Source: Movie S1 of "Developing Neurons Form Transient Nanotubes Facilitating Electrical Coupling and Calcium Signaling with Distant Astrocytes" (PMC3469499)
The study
The authors co-culture freshly dissociated hippocampal neurons from embryonic day 18 Wistar rats with a low-density population of rat whole-brain astrocytes on poly-lysine/laminin-coated glass, and study how the two cell types interact in the first hours to one day.

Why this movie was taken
It is the live-imaging part of the study, made soon after plating (the text gives 1 h in the methods, 2 h in the results), before neurites form. Cells are untreated. It is a single panel of differential interference contrast (DIC) microscopy, 40x oil objective, with no fluorescent marker; grey levels show optical relief only. The paper recognises neurons at this stage by their small diameter and brightness, and non-polarized shape; astrocytes were plated earlier. One frame every 2 min; the printed clock runs from 0 to 80 min. No scale bar is visible in the frames supplied. Yellow arrows were added by the authors to mark points of interest.

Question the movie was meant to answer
How do immature neurons and nearby astrocytes behave towards each other over this period, and does any physical interaction between them change with time?

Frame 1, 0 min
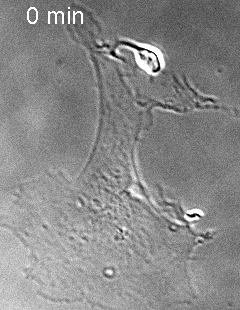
The two partners are a well-spread astrocyte and a freshly plated hippocampal neuron that has yet to build its axon and dendrites. The astrocyte is strongly adherent: its thin lamella hugs the laminin-coated glass, organelles crowd its thicker central region, and a broad arm stretches toward the neuron, with concave edges suggesting actomyosin tension between adhesion sites. The neuron, only recently dissociated, is still compact and tall, so its steep sides give strong optical relief while the astrocyte barely contrasts with the glass.

In culture generally, young neurons extend actin-driven filopodia and lamellipodia before neurites form, and cells can touch through adhesion molecules such as N-cadherin. Contact may be made by protrusions growing out, or kept as a drawn-out membrane strand when touching cells move apart; tunnelling nanotubes, thin bridges that join two cytoplasms, have been seen to form in both ways (PMC13237313). The movie tests whether such contacts form, persist or break.

At the start, the neuron is already beside the astrocyte's arm, and its body tapers into a thick, curved extension reaching the ridged margin there. This looks like contact, but DIC cannot show whether the membranes adhere, merely overlap or are continuous. The extension is probably a short protrusion or trailing attachment rather than an established neurite. The small refractile body on the astrocyte's flank, beyond the base of the arm on the neuron's side, could be a cell fragment; its identity is unclear.

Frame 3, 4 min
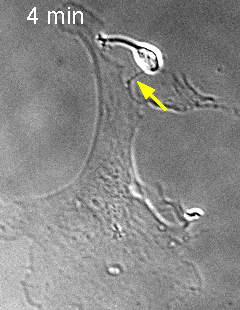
The astrocyte is rapidly remodelling its edges, while the neuron stays put and its contacts with the astrocyte change. The neuron's extension straightens and reaches farther across the astrocyte's arm, ending in a small splayed tip. Because the cell body barely shifts, this favours a motile protrusion over a trailing attachment, probably driven by actin assembly, though the astrocyte could be pulling the tip.

At the base of the neuron's body, short-lived ruffles at 2 min give way to the thin, bent line at the authors' arrow, which joins the body to a newly curved lamellar margin. This may be a second contact, left as the lamella draws back between attachment points, or a fine protrusion. DIC cannot separate these or show whether the membranes are continuous.

Elsewhere the astrocyte's lamella withdraws to a smooth concave edge beside the base of its arm, consistent with actomyosin pulling the margin taut between remaining adhesions.

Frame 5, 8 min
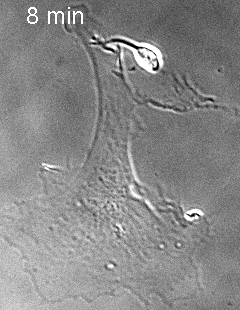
The arrowed link between the neuron's body and the astrocyte has not lasted: by 6 min the bent line no longer spans the gap, and only a short dark stub remains near the base of the neuron's body. The link probably detached or was drawn in, although a very thin strand could go undetected in DIC.

Contact now centres on the neuron's extension. Its tip reaches slightly farther and divides into several short, thick folds, while the astrocyte's nearby margin straightens into a steep ridge with small spikes that runs up to the extension's underside. The stronger relief suggests an actin-driven ruffle or a folded edge under tension. Which cell made the folds at the tip is unclear, since the two overlap there.

The astrocyte also advances a lamella with a raised ruffle into the concave bay beside its arm's base, reversing the earlier withdrawal. Its edges are therefore cycling between protrusion and retraction, so brief contacts could be made and lost without directed attraction.

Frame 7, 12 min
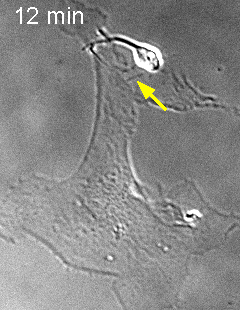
The astrocyte re-extends its lamella toward the neuron, so contact beside the neuron's body is renewed by the spreading glial edge while that body stays put. By 10 min the steep ridge has flattened into a thin sheet filling much of the gap; by 12 min its faint folds reach the base of the neuron's body, at the arrow. This probably reflects renewed actin-driven spreading along the laminin, perhaps with relaxed tension. DIC cannot tell whether the sheet adheres to the neuron or slides beneath it.

The neuron's extension loses its folded tip, then appears as a thin process reaching the arm's far margin, with a short side spike. The margin now bends sharply there, suggesting mechanical coupling, though the overlap still obscures which cell owns each spike.

Elsewhere, the astrocyte withdraws its lower margin to a smooth edge, mostly by 10 min, while spreading on both flanks, including past the refractile body. The lamella's broad cycling makes untargeted contact as plausible as attraction.

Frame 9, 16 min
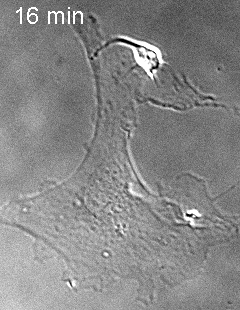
The neuron now changes shape itself: its body, rounded through 14 min, becomes angular by 16 min, with a pointed base ending in a fine spike and a smaller spike on the side away from the extension. This probably reflects new actin-based protrusions or attachments to the sheet around it, though pulling by the astrocyte could also draw the base into a point.

The neuron also gains a fine line to the astrocyte from the side of its body that faces the arm. By 14 min it runs out over the glial sheet from where only a dark stub showed earlier, and it is still there, fainter at its far end, at 16 min. Growth from a fixed spot on a body that stays put suggests a filopodium, although a glial fold cannot be excluded.

The extension simplifies. Its side spike is gone by 14 min, and its tip, which overshot the arm's far margin, now ends at that edge, thin and beaded. The astrocyte's sharp bend there smooths out although the tip remains, so the coupling I inferred from it is weaker, or tension has relaxed.

The astrocyte keeps remodelling far from the neuron, drawing its flank opposite the refractile body into a taper with concave edges and raising a small ruffle on its lower edge.

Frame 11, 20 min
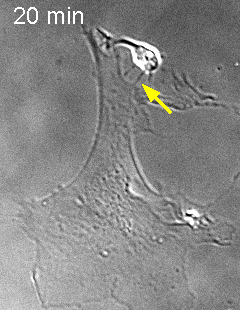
The neuron now has several fine links to the astrocyte: its pointed base has rounded up by 18 min, and by 20 min new thin, straight lines join its underside to the lamella, the clearest at the authors' arrow. Beside them, the line from the body's side that appeared at 14 min is faint and broken at 20 min but keeps the same root. The straightness of the new lines suggests tension. They could be retraction fibres left as the base rounded up, or new actin-filled filopodia; the side line came before the rounding, so a filopodium fits it better. DIC cannot show which cell owns them or whether the membranes are continuous. Because the first arrowed link vanished within minutes, the new ones may be transient too.

The neuron's extension rebuilds its tip, from a thin, beaded end into short branches and then a splayed, thickened fan on the astrocyte's arm. This resembles a growth cone, although astrocyte ruffles may contribute.

Away from the neuron, the astrocyte rapidly pushes a thin lamella past its concave lower edge, replacing the small ruffle, probably by actin assembly. It withdraws the lamella beside the refractile body, so its remodelling remains broad rather than directed at the neuron.

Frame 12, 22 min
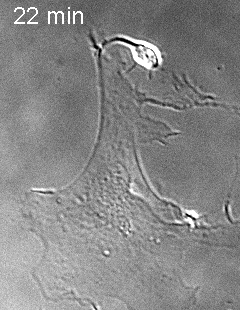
The neuron loses one fine link to the astrocyte but keeps another, so its contacts turn over individually. The line arrowed at 20 min is no longer visible, while a neighbouring line still runs from the side of the neuron's body toward the lamella, and a short spike remains on its underside. The lamella's margin now slopes away from the body, so glial withdrawal may have broken or exposed links; detachment or retraction of a neuronal filopodium would look similar.

The fan at the extension's tip collapses within 2 min, leaving a thin, arched process that meets the arm's far margin at a sharp node with a spike beyond it. That margin bends inward again, reviving the case for mechanical coupling there, although the astrocyte's own retraction could also form the node.

Elsewhere, the astrocyte raises a ridge on one flank, spreads pointed lamellae on the arm's neuron-facing side and past the refractile body, and folds its lower edge inward. This remodelling still shows no clear bias toward the neuron.

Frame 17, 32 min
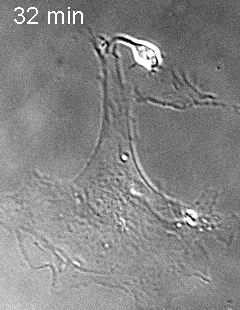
The astrocyte narrows its arm and gives up most of the sheet beside the neuron's body, leaving the neuron's extension as the main contact. The neuron-facing margin draws in to a long, taut edge by 28 to 32 min, probably through actomyosin contraction and loss of adhesions. Both margins converge on the extension's tip, where folds open at 26 min and then gather into a compact knot. This persistent contact supports mechanical coupling, although the astrocyte's own adhesion could anchor the knot.

The neuron's fine side process fades to a stub by 28 min, nearly reaches the arm again at 30 min and is short at 32 min, always from the same root, so it is probably a cycling filopodium rather than a passive retraction fibre.

Farther down the arm, the pointed lamella folds and collapses by 28 min. Small vesicles then appear at that margin, and by 30 min a larger one lies deeper and moves farther inward by 32 min, possibly a macropinosome sealed from the ruffle. Elsewhere the lower lamella retracts, then spreads thinly again.

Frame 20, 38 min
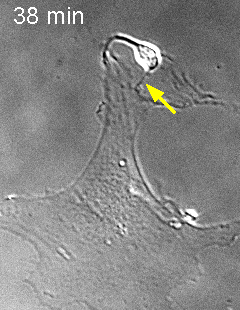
The neuron regains a fine link to the astrocyte while its main contact is reshaped under what looks like tension. A spike grows from the base of the neuron's body at 34 min, a short rod lies just below at 36 min, and by 38 min a thin line (arrowed) meets the hooked end of a ridge beside the arm. Because the astrocyte re-extends a sheet there from 34 min, widening the arm, the link could be a neuronal filopodium meeting a glial ruffle. DIC cannot show its ownership or continuity.

The knot at the extension's tip compacts by 36 min, then opens as the extension bends down along the arm's far margin at 38 min. The spike beyond that margin fades, suggesting that an outer adhesion let go and the contracting astrocyte pulled the attached tip toward itself. This strengthens mechanical coupling, though active neuronal growth along the margin could contribute.

Elsewhere, the astrocyte's lower lamella spreads until 36 min, then partly withdraws, while its flanks become taut.

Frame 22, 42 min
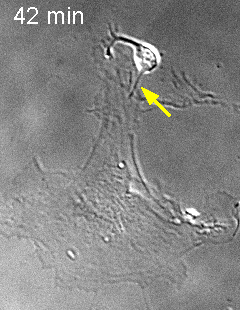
The neuron's link at its base becomes thicker and outlasts the earlier arrowed ones. The faint line of 38 min is by 40 min a continuous strand curving from the tapered base into the astrocyte's hooked ridge, and by 42 min a straight process ending on the arm, apart from that ridge. Its continuity with the body favours a neuronal protrusion, probably actin-based. Its straightening suggests tension, though a glial fold lifted against the neuron remains possible.

The extension's bent end swings inward as a foot at 40 min, then shortens to a compact knob, while new spikes sprout outward from the bend. This looks like growth-cone-like reorganisation, so my view that glial pulling bent the tip is weaker. The neuron's opposite side process shrinks to a dot.

The astrocyte relaxes its taut far flank into a spreading sheet with a raised ridge, and spreads a rounded lamella beyond the refractile body. Its lower lamella advances, then withdraws by 42 min, leaving a thin strand, probably a retraction fibre.

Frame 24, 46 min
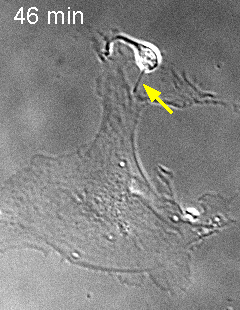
The neuron's link at its base has now held for several minutes, so it is becoming a sustained contact. It stays straight and joined to the neuron's body through 46 min. At 44 min its foot sits at a corner where the arm's neuron-facing edge meets the side ridge, which suggests it anchors at, or pulls on, the glial margin. A neuronal filopodium under tension fits best, but DIC cannot show whether the membranes fuse or merely adhere.

The neuron's extension keeps rebuilding its tip: the outward spikes are gone by 44 min as the knob splays into folds on a thinned neck, then it is a thick hook with a small foot by 46 min. Its position on the arm barely changes, so the contact persists while its tip turns over.

The astrocyte withdraws its lower lamella to a smooth arc by 44 min, probably by actomyosin contraction, then sends small sheets past it. Beside the refractile body, it raises a spike that broadens into a folded flap, as the lamella beyond narrows.

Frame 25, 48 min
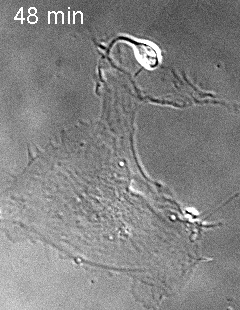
The neuron's link at its base shortens to roughly half its length within 2 min, and the astrocyte's edge comes with it. The foot now lies closer to the neuron's body, beside a corner in a newly raised glial ridge that runs from the extension's tip to the side ridge. A contracting neuronal filopodium pulling on an adherent glial margin would explain this, and would support mechanical coupling. The astrocyte could equally have advanced its own sheet, with the filopodium shortening independently; a tiny gap at the foot leaves attachment uncertain.

The extension's hooked foot gives way to a smooth arch ending in a node on the ridge, with outward spikes returning beyond it. Separate folds rise along the arm's far margin, so glial ruffling probably contributes to this remodelling.

Beside the refractile body, the astrocyte loses its folded flap and withdraws the lamella beyond, leaving thin, straight strands, probably retraction fibres. Its opposite flank raises small spikes, so its remodelling remains widespread.

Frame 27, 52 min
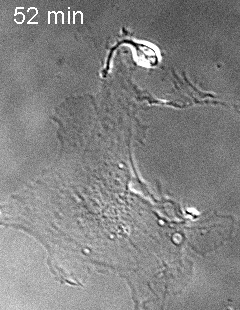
The neuron's thin link at its base is gone by 50 min, so the sustained contact I inferred lasted only about 10 min. The filopodium probably shortened fully as the astrocyte's sheet reached the body, though detachment is possible. A dark dot now marks the body's side, at the root of the earlier cycling side filopodium rather than that of the lost link, and a faint glial margin runs from there to the side ridge.

The neuron's extension is again the clearest contact. By 50 min it runs farther down the arm's far side into thick, splayed folds; by 52 min these condense into a compact knob while the shaft stays thick. The glial ridge that joined its tip to the side ridge flattens, so the extension now stands out as the neuron's own process. Growth-cone-like turnover fits, with glial pulling as an alternative. Small protrusions also appear on its outer bend.

The astrocyte meanwhile spreads broad, thin lamellae beside its arm and past the refractile body, probably by actin assembly, while its lower margin advances and then withdraws into concave arcs. Near the refractile body, where the folded lamella had collapsed, a large ring-shaped vesicle is clear by 50 min and moves inward by 52 min, probably fluid trapped by a closing ruffle.

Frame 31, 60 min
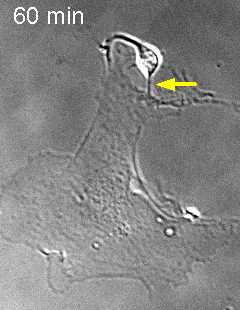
The neuron builds a new link to the astrocyte from the base of its body, and the order of events supports a neuronal filopodium. A small spike at 54 min becomes a short rod at 56 min, then a thin line nearing the side ridge at 58 min; by 60 min it meets that ridge as a straight strand (arrowed). The body and ridge barely separate while the link forms, which argues against a retraction fibre and favours actin-driven outgrowth, though a glial fold could contribute to the rod. By 60 min the body's base is drawn into a point along the strand, suggesting tension after attachment. DIC still cannot show membrane continuity.

The neuron's extension meanwhile loses its distal knob and shortens along the arm's far side, as spikes cluster at its bend and its proximal shaft thickens. It probably retracts its tip, although glial remodelling may help.

The astrocyte spreads its flank lamella beside the arm, then withdraws it to a taut edge by 60 min, while its lower margin also advances and retreats.

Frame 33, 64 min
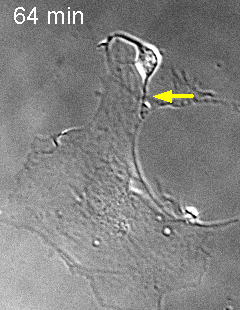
The neuron strengthens its new basal link: the strand stays joined to the tapering body for another 4 min, and by 64 min it is longer and reaches past the side ridge onto the arm's concave margin. Most of the lengthening comes after 62 min, when the end becomes a thickened, folded tip. This looks like a filopodium maturing into a small process with a growth-cone-like end, probably through actin assembly and membrane addition. The body barely moves, so passive stretching alone is unlikely, but the astrocyte draws this margin into a smooth, taut arc by 62 min and could be pulling an attached tip or contributing the folds.

The neuron's older extension keeps its thick proximal shaft, but its distal part beyond the bend thins by 64 min, leaving one outward spike. The two processes may compete for material, though the timing alone cannot show it.

The astrocyte raises a ruffle on its far flank and pulls part of its lower margin taut while spreading another, so its remodelling remains widespread.

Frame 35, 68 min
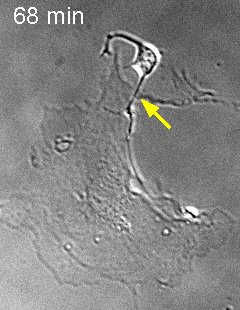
The neuron keeps building its basal link into a process, which lengthens by about half in 4 min while the cell body barely moves. At 66 min its end splays into two short barbs at the astrocyte's concave margin, like a small growth cone. By 68 min there is a node there, with a fine side branch over the arm and a beaded distal segment running along that margin. Outgrowth guided by the glial edge fits best. Because the margin also shifts inward and the strand tilts with it, the two are probably mechanically coupled, and glial pulling may add to the lengthening. DIC still cannot show membrane continuity.

The neuron's older extension loses its outward spike and regrows a bent distal part with a forked foot, weakening my idea that the two processes compete.

The astrocyte's flank ruffle closes into a ring and moves inward, possibly a macropinocytic cup. Its lamellae spread past the refractile body and on the lower flank, while its lowest edge withdraws, leaving a strand.

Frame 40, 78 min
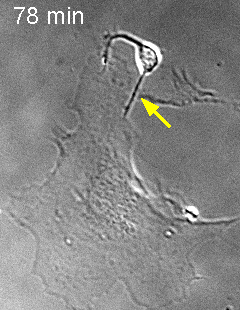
The neuron now holds its basal link as a stable, straight process while the astrocyte's arm withdraws and returns around it. The beaded distal segment is gone by 70 min, leaving a forked foot that compacts into a knob at 72 min and then a plain end. The neuron probably resorbed that segment, so my inference of continued outgrowth along the glial margin held only briefly. The link has lasted since about 60 min, longer than any earlier basal one. Its straightness and nearly fixed foot fit an anchored process under tension, but DIC cannot show adhesion or membrane continuity.

By 72 min the astrocyte has drawn its arm back from the older extension, whose tip still splays and folds at 74 to 76 min with no visible glia beneath. This favours neuronal growth-cone-like turnover over glial folding. By 78 min a broad, thin glial sheet spreads back to that tip as the extension lengthens again.

Past the refractile body, the astrocyte withdraws its lamella to a taut strand.

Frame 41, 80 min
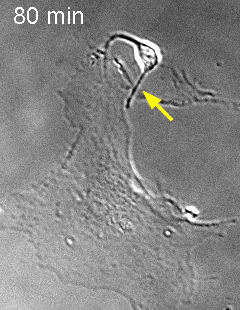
The neuron ends the movie still linked to the astrocyte by its basal process, which shortens by about a fifth in 2 min while staying straight and thick. Its foot moves toward the neuron's body and now caps a smooth, taut glial margin that runs directly into it. Neuronal contraction pulling on an adherent margin fits well, although the astrocyte could have reshaped that edge itself. The foot is therefore less fixed than I described at 78 min.

A new beaded rod meets this process partway along and points toward the older extension. It could be a neuronal side branch or a glial fold. The extension's bent end thins, and short spikes cluster outside its bend, continuing its tip turnover.

The astrocyte spreads its far flank and withdraws its lower margin. Over 80 min, brief links from the body's base gave way to one lasting about 20 min, so contact there became more persistent, but DIC cannot show membrane continuity or directed attraction.

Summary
A freshly plated neuron stays almost in place while its protrusions and a restless astrocyte repeatedly make and remake contact. At 0 min the neuron's curved extension already reaches the astrocyte's arm. The extension persists to 80 min, while its tip repeatedly splays, folds, bends and shortens, as a growth cone does. Its contact is less constant: from about 72 to 76 min no glial sheet is visible beneath it.

From the neuron's body, fine links come and go at two sites. On the side facing the arm, a filopodium-like process recurs from one root between 6 and 34 min, a stub at some times and reaching the glial sheet at others (14, 22, 26 min). From the base, the first arrowed links vanish within minutes (4 to 6 min, 20 to 22 min), and one lasts about 10 min (38 to 48 min). Another grows from a spike at 54 min, meets the side ridge by 60 min, thickens and elongates by 68 min, and remains to 80 min. Their order of growth suggests neuronal filopodia, probably actin-driven at first, that can be stabilised and come under tension.

The astrocyte meanwhile cycles its lamellae all around its edge, probably by actin assembly and actomyosin contraction. This cycling moves the glial edge toward and away from the neuron, creating chances for contact as well as pulling on it.

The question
The movie partly answers the question. It shows clearly that physical interaction changes with time: the basal links at 4 and 20 min are brief, the one at 42 min lasts longer, and the one formed by 60 min survives about 20 min as a thick, straight process. The 54 to 60 min sequence supports outgrowth from the neuron, as the body and ridge do not separate. That ridge keeps its place on the glass for 80 min while the rest of the glial edge remodels, so it may be a firmly anchored glial process or a strand of other origin. By 64 min the process has passed it onto the astrocyte. At 80 min the process runs straight into a taut glial margin, which suggests mechanical coupling.

The late link could be a young neurite, an adherent filopodium or a tunnelling nanotube. Nanotubes can form by filopodia-like outgrowth and in neural cells last only minutes (PMC13237313), and nanotubes between astrocytes and immature neurons have been reported to carry electrical coupling and calcium signals (PMC8909287). The movie fits outgrowth and a lifetime of minutes, but DIC cannot show whether the process hangs free of the glass, whether the membranes adhere, overlap or are continuous, nor whether anything passes between the cells. One pair cannot establish attraction or a general trend.

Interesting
1. The neuron's basal links repeatedly arise from one region of its body (42, 60, 80 min), and its side filopodium from another (6 to 34 min). These could be protrusion hotspots, the basal one becoming an early second neurite, although the neighbouring glia may bias them. Confidence: moderate. Test: image actin and microtubules in neurons with and without astrocytes, following the cells until axons form.

2. The process's foot and the glial margin move together (46 to 48 min, 78 to 80 min), so pulling may stabilise contact. Confidence: moderate for coupling, low for which cell pulls. Test: label the two membranes differently, cut the process with a laser and measure recoil, block N-cadherin or myosin II, and load one cell with dye to test continuity.

3. The astrocyte forms large vesicles where ruffles collapse: one beside the arm by 30 min, and a ring near the refractile body by 50 min that moves inward, shrinks and remains to 80 min. This fits macropinocytosis, recycling membrane or taking up medium. A flank ruffle that closes into a ring (66 to 68 min) is gone by 70 min, so it may not have sealed. Confidence: moderate. Test: add fluorescent 70 kDa dextran, with and without the inhibitor EIPA.

